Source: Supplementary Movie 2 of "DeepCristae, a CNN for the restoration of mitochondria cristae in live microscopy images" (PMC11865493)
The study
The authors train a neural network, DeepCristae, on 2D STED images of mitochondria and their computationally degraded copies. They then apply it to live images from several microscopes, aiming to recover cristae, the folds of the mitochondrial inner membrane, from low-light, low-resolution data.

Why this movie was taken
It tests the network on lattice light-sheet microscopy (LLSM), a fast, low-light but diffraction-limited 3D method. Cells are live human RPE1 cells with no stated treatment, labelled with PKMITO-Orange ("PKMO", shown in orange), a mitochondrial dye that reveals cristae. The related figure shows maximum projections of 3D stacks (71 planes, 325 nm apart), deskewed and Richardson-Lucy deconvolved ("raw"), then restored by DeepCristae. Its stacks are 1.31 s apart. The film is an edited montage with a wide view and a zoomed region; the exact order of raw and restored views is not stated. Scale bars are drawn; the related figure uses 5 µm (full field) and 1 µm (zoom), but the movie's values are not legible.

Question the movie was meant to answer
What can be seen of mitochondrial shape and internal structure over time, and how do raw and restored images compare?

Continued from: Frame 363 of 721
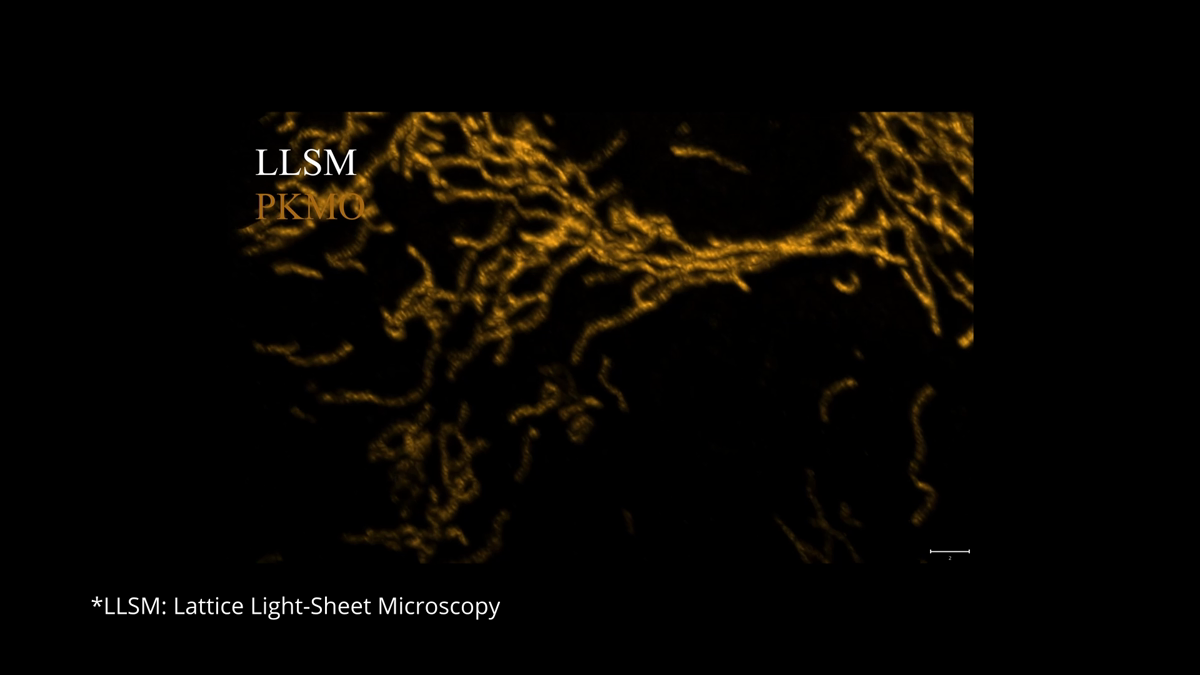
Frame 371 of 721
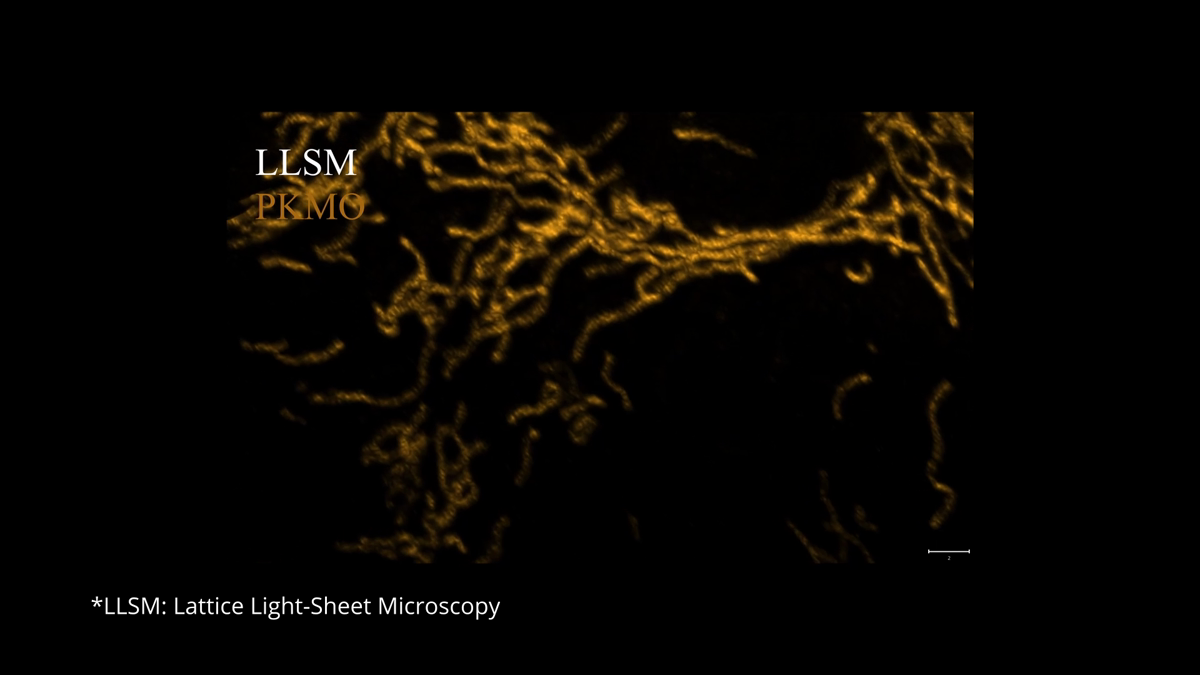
The mitochondria hold every shape and position over this brief interval while the view zooms and turns slightly, so the restored view is still of one moment. The bundle frays into the same small mesh at its far end, and a rounded tip near that mesh leaves only because the zoom pushes it out of view.

The restored grains add a little. The isolated arc-shaped mitochondrion has a brighter PKMO tip, which could be denser inner membrane, a thicker end or a tilt in depth; without time passing, its persistence doesn't rule out noise. By the 2 µm bar, grains along isolated tubules sit roughly 300 to 450 nm apart. Crista spacing in cultured cells averages about 90 to 130 nm [PMC9907107], so the grains would more likely represent groups of cristae, or restoration texture, than single folds.

The wavy tubule keeps its two narrow dips, which a held view cannot show to be dividing or stable.

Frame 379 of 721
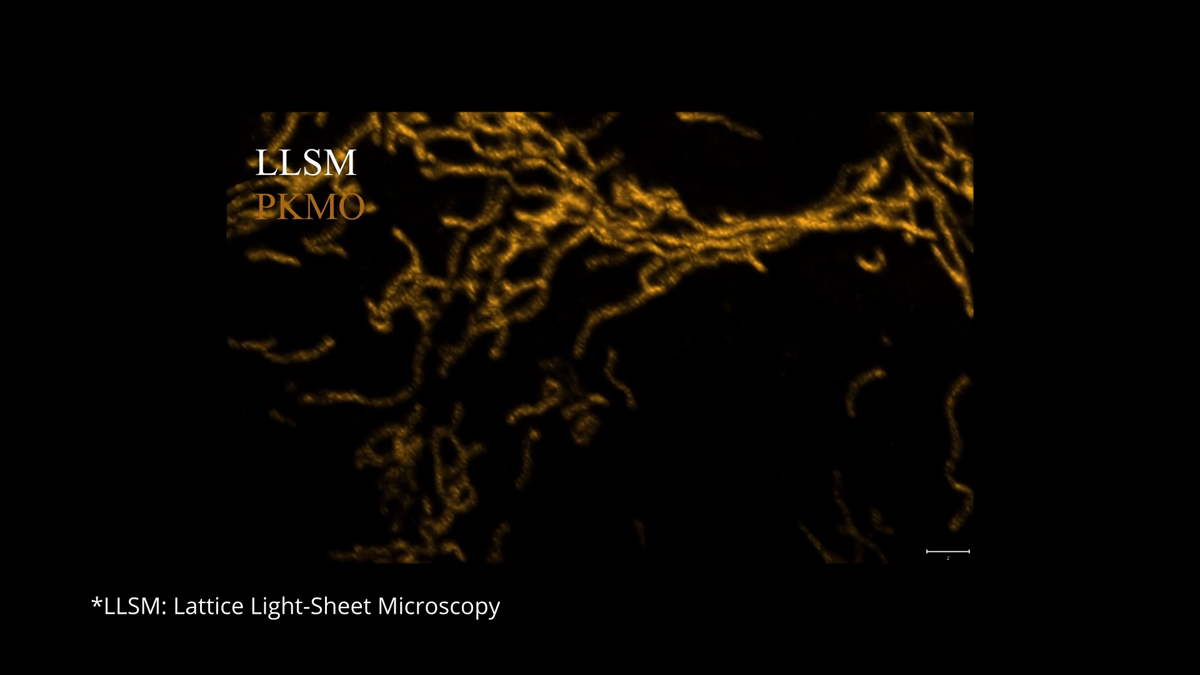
The mitochondria stay fixed, hook included; tubules shift outward or leave the view only because the zoom continues. The same restored moment is on view, so nothing here measures mobility.

A small, faint mitochondrial profile lies just beyond the bright tip of the isolated arc. It could be a short fragment, or the visible part of a tubule that tilts or dims along its length; I see no division that produced it. In other cells, small mitochondria are often the more mobile ones, but whether this one is tethered or free cannot be told from a held view.

The perinuclear bundle bears a short spur with a free end. Such a spur could be a branch formed by fusion, a tip being drawn out along a microtubule, or a separate tubule ending over the bundle in depth. PKMO remains granular along these mitochondria, but individual cristae can't be distinguished.

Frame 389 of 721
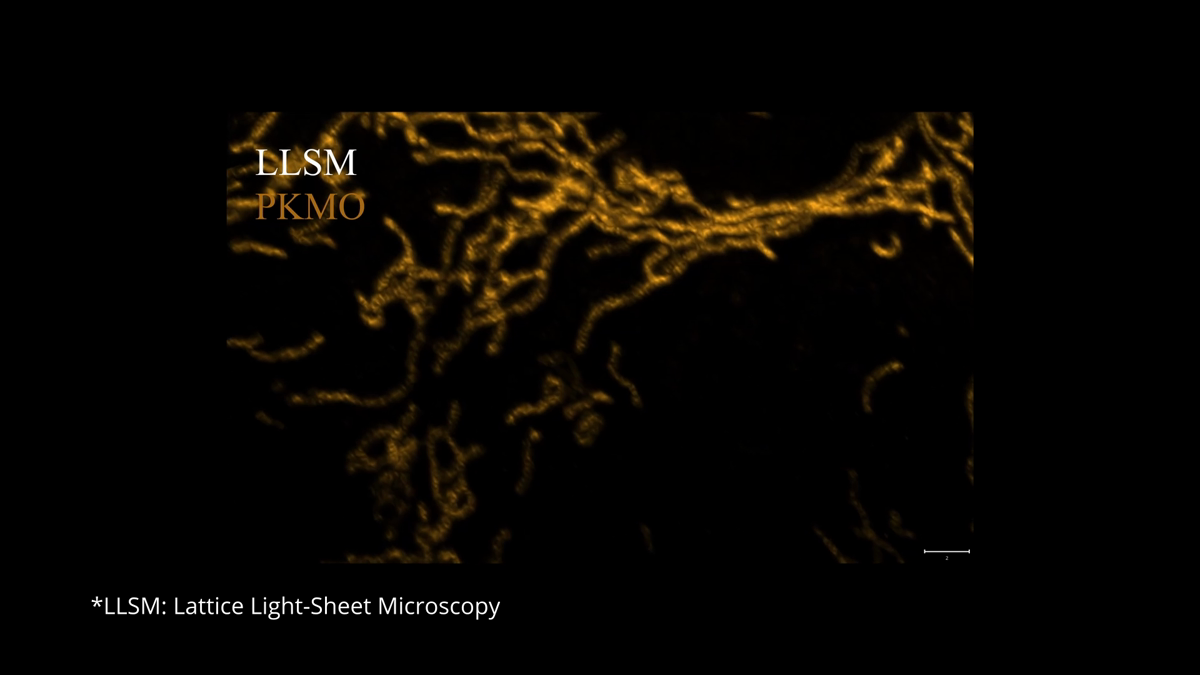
The mitochondria keep their shapes in the same held, restored view. The wavy tubule slips out of sight only because the zoom continues, with its narrow dips unresolved as neck or gap.

The perinuclear bundle contains several parallel strands, including a dimmer, granular one along the side where the spur projects. This strand probably lies in the same cell as its brighter neighbours, so differing dye uptake between cells is unlikely to explain it; it may be thinner, carry less inner membrane or be less energised. In other work, individual mitochondria within one cell can differ in potential, but PKMO follows potential only partly, so the dye alone can't choose between these. Individual cristae still can't be distinguished.

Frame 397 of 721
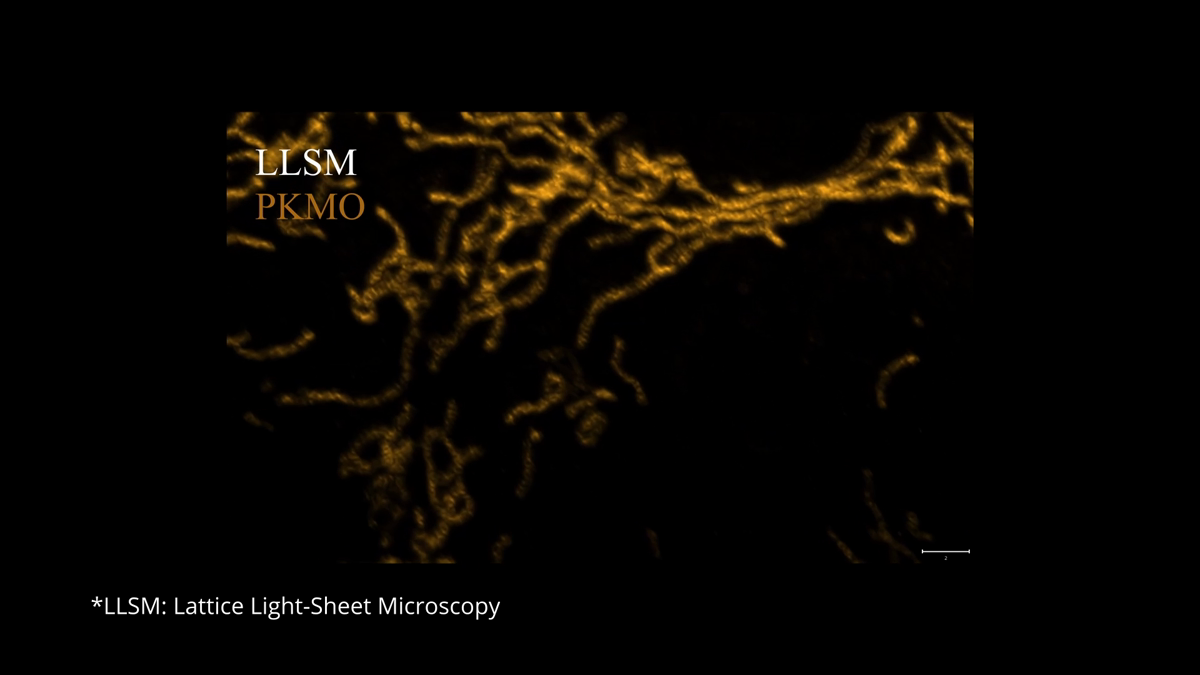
The mitochondria are unchanged: the zoom and a slight turn of the view account for all apparent movement, including the arc's seemingly sharper bend. The arc remains one piece with a weaker PKMO stretch beside its bend, which could be a thinner segment or a tilt in depth. Without elapsed time it can't be called a constriction.

The dimmer strand in the perinuclear bundle is still the same sample of label, so its persistence adds no new evidence. The grains likewise keep their pattern along the tubules, as expected if one restored moment is being enlarged, and say nothing about inner-membrane movement.

That limit matters because in other cells cristae can move, merge and split within seconds, with MICOS and OPA1 shaping them, while the outer membrane hardly changes. Only successive time points could show whether that happens here.

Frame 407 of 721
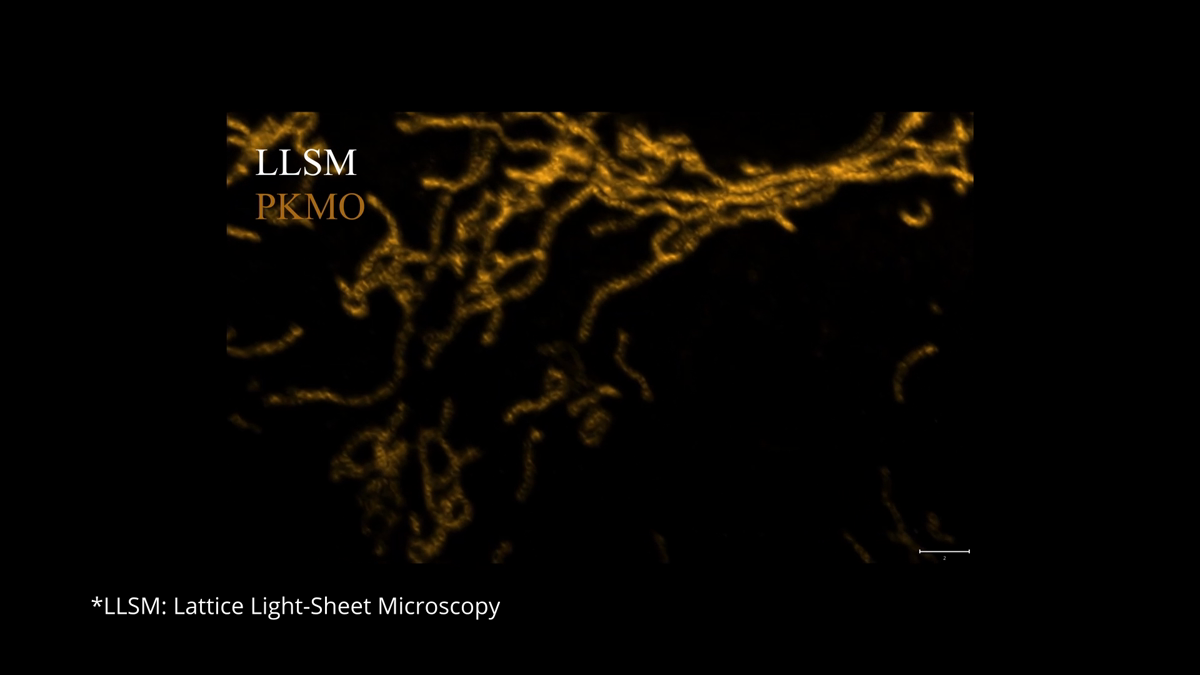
The mitochondria keep their shape and connections because one restored moment is still being enlarged; the hook does not flex, and the arc's weaker stretch can neither progress nor recover.

The network's topology is easier to read at this magnification. Where a long tubule leaves the perinuclear bundle, it forms a small loop against the bundle's edge, and a larger oval mesh lies open in the flank. In other cells, such loops can form when a mitochondrial tip fuses to the side of a tubule, giving a branched network that can share proteins, metabolites and mtDNA. Tubules crossing at different depths would look alike, and because no time passes, persistence doesn't favour true junctions.

PKMO remains granular without individually distinguishable cristae, so the outer shape leaves inner-membrane organisation undetermined.

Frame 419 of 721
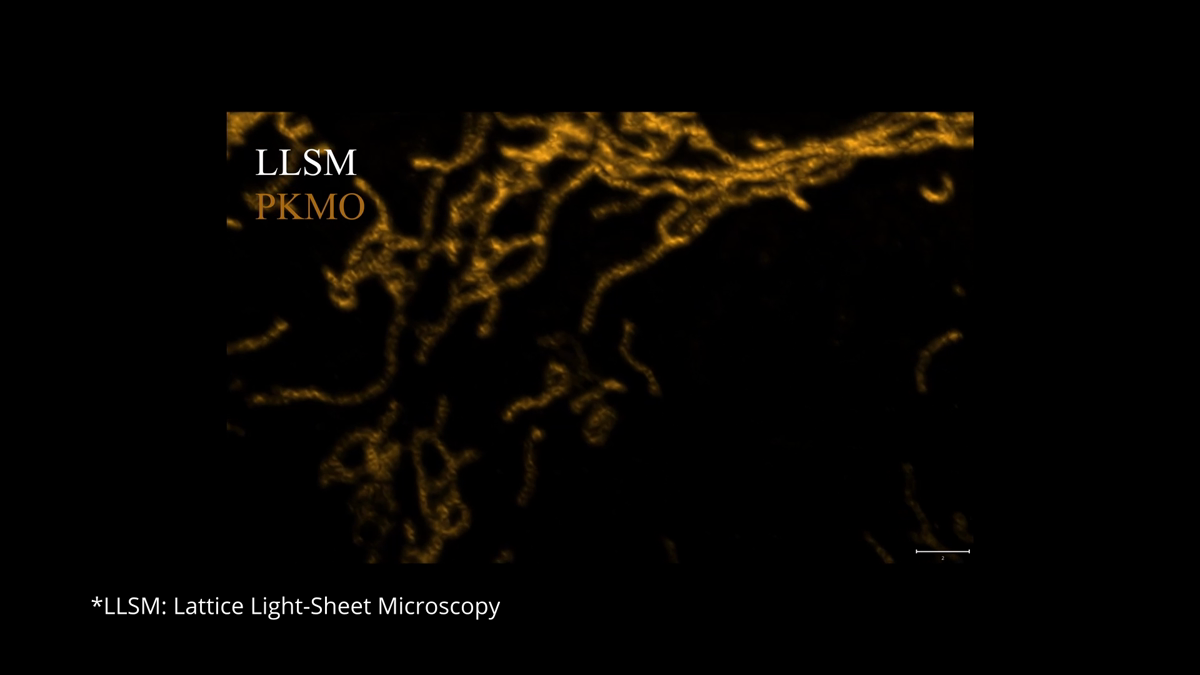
The mitochondria hold their outer form while the same restored moment is enlarged. The arc stays in one piece through its bend, and the spur and the loop beside the bundle look attached, but the view gives no test of whether these links last.

The sparse region between the bundle and the arc isn't quite empty. At least one very faint spot lies there, which could be a small or poorly labelled mitochondrion, dye held in another compartment, or background. Restoration lifts dim signal more than bright signal, so faint spots gain prominence, and the spot's fixed place doesn't distinguish these options.

PKMO grains in the arc and the bundle can't be assigned to individual cristae, so inner-membrane dynamics remain undetermined.

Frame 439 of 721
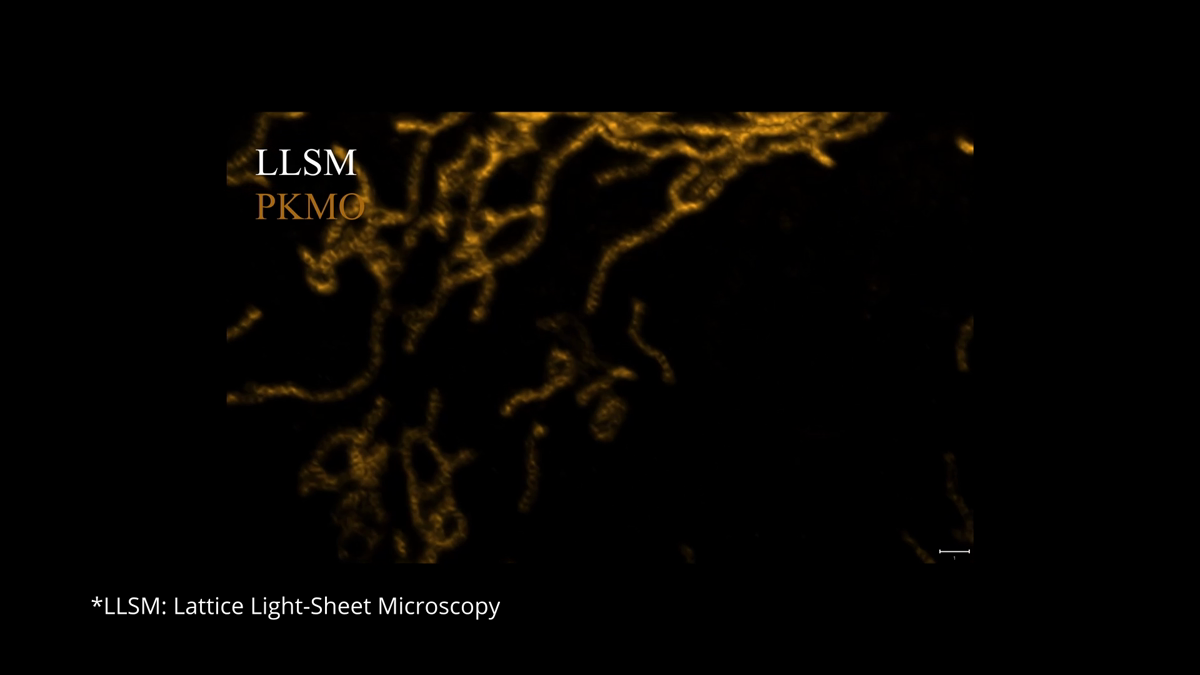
The mitochondria keep their outer form in the held, restored view, and the hook and isolated arc are leaving only because the zoom crops them.

The inner-membrane label is more informative at this magnification. Toward the free end of the long tubule leaving the perinuclear bundle, PKMO forms short bands crossing the tubule. Cristae often lie across the tubule's axis, so these bands fit that arrangement. By the 1 µm bar, they sit roughly 250 nm apart, about twice the mean crista spacing of 90 to 130 nm in other cultured cells [PMC9907107]. Each could therefore be a group of cristae, or a pattern imposed by a network trained on cristae. With no time passing, their movement or splitting can't be judged.

A short wavy mitochondrion lies beside that free end, close to a small cluster with a loop-ended and a broad oval mitochondrion. The tips are near enough for contact, but a held view can't show whether motors are bringing them together.

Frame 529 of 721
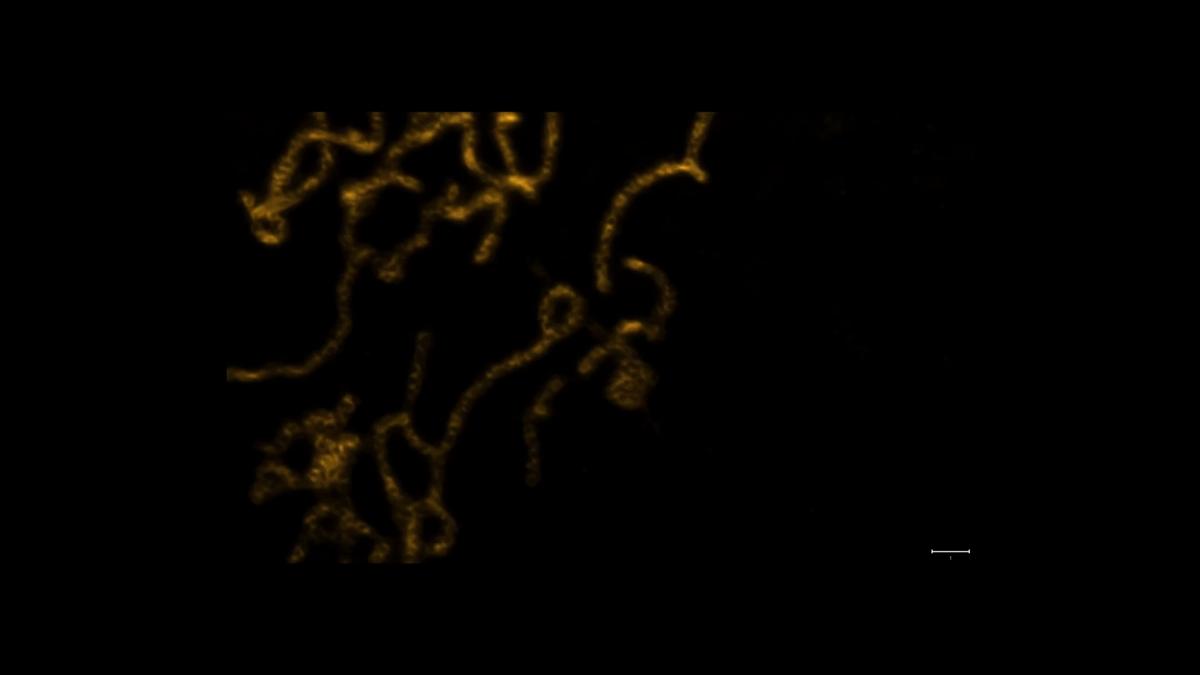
The mitochondrial network is now visibly remodelling: once the held view gives way to real time, it bends, exchanges partners and probably undergoes both fission and fusion. In the flank, a forked tubule separates from the mesh, leaving a short piece with a free upper end; this looks like fission, classically driven by Drp1. That piece then curls, its lower end meeting the neighbouring long tubule and its upper end approaching the mesh.

Later, an arm of the lower mesh lengthens until it and the tail of the loop-ended mitochondrion become one continuous tubule. This fits tip-to-tip fusion through mitofusins and OPA1, though end-to-end contact or overlap in depth would look alike without evidence of content mixing. The short wavy mitochondrion bends into a hook whose lower end meets the cluster beside it. The long tubule's free end reaches toward the loop, then draws back.

From the broad oval mitochondrion, a thin, dim process shoots out by as much as about 2 µm, withdraws and reappears. In other cells, KIF5B extends and retracts such tubules along microtubules [PMC7478960]. The oval also shows PKMO bands about 250 nm apart across its width, but single cristae can't be tracked.

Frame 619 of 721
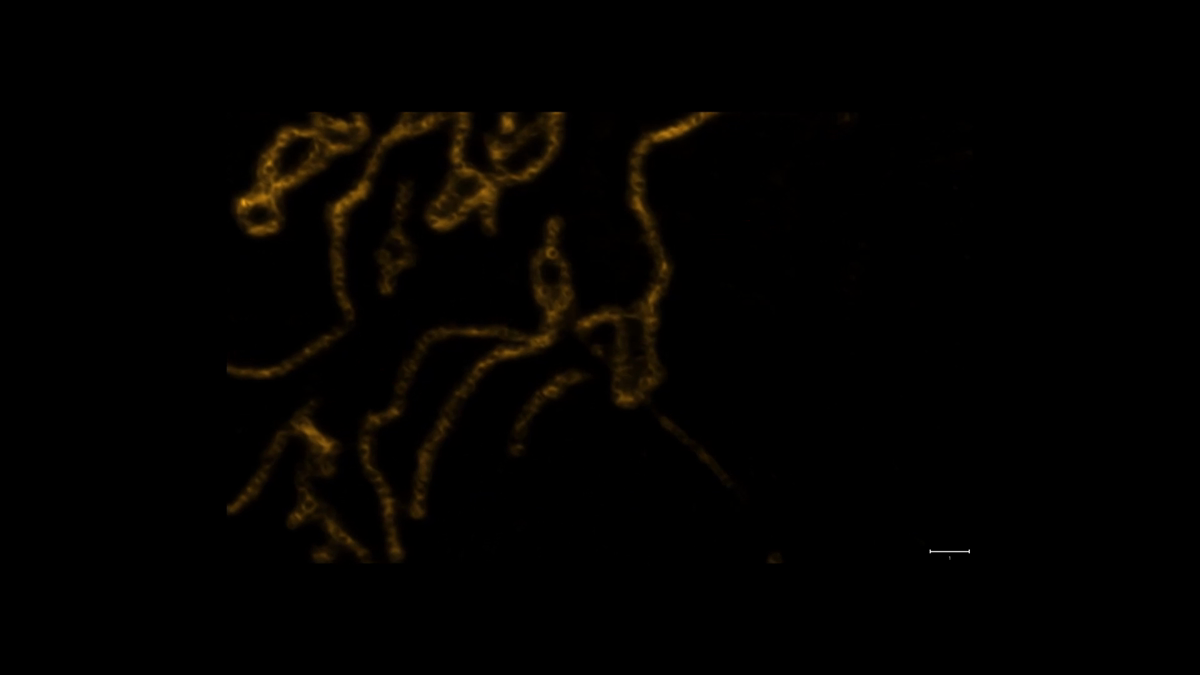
The mitochondrial network is rewiring itself by fission and fusion, both marked by the authors, before the view freezes. In the lower mesh, the upright arm lengthens, briefly spans to the flank mesh and draws back, then bends over and reaches the neck of the loop-ended mitochondrion. The bridge beneath it later parts, freeing that mitochondrion's lower tail while the other side stays continuous with the new arch, so partners are exchanged without the network fragmenting. Drp1 probably drives the cut.

Meanwhile, the hook beside the cluster straightens. The long tubule's searching end touches the loop, leaves it, and meets the straightened hook along its side, not at its tip. The hook's tip remains as a side spur that shrinks away until one continuous tubule is left. Lasting continuity makes mitofusin- and OPA1-mediated fusion more likely than overlap, though content mixing isn't tested.

In the flank, the oval mesh opens early, and a piece later detaches with a ring-like swelling, probably a second fission. The broad oval mitochondrion opens into a loop, and its thin process withdraws and extends again to about 3 µm, as KIF5B pulling on a microtubule could produce [PMC7478960]. PKMO grains persist, but individual cristae can't be followed through these events.

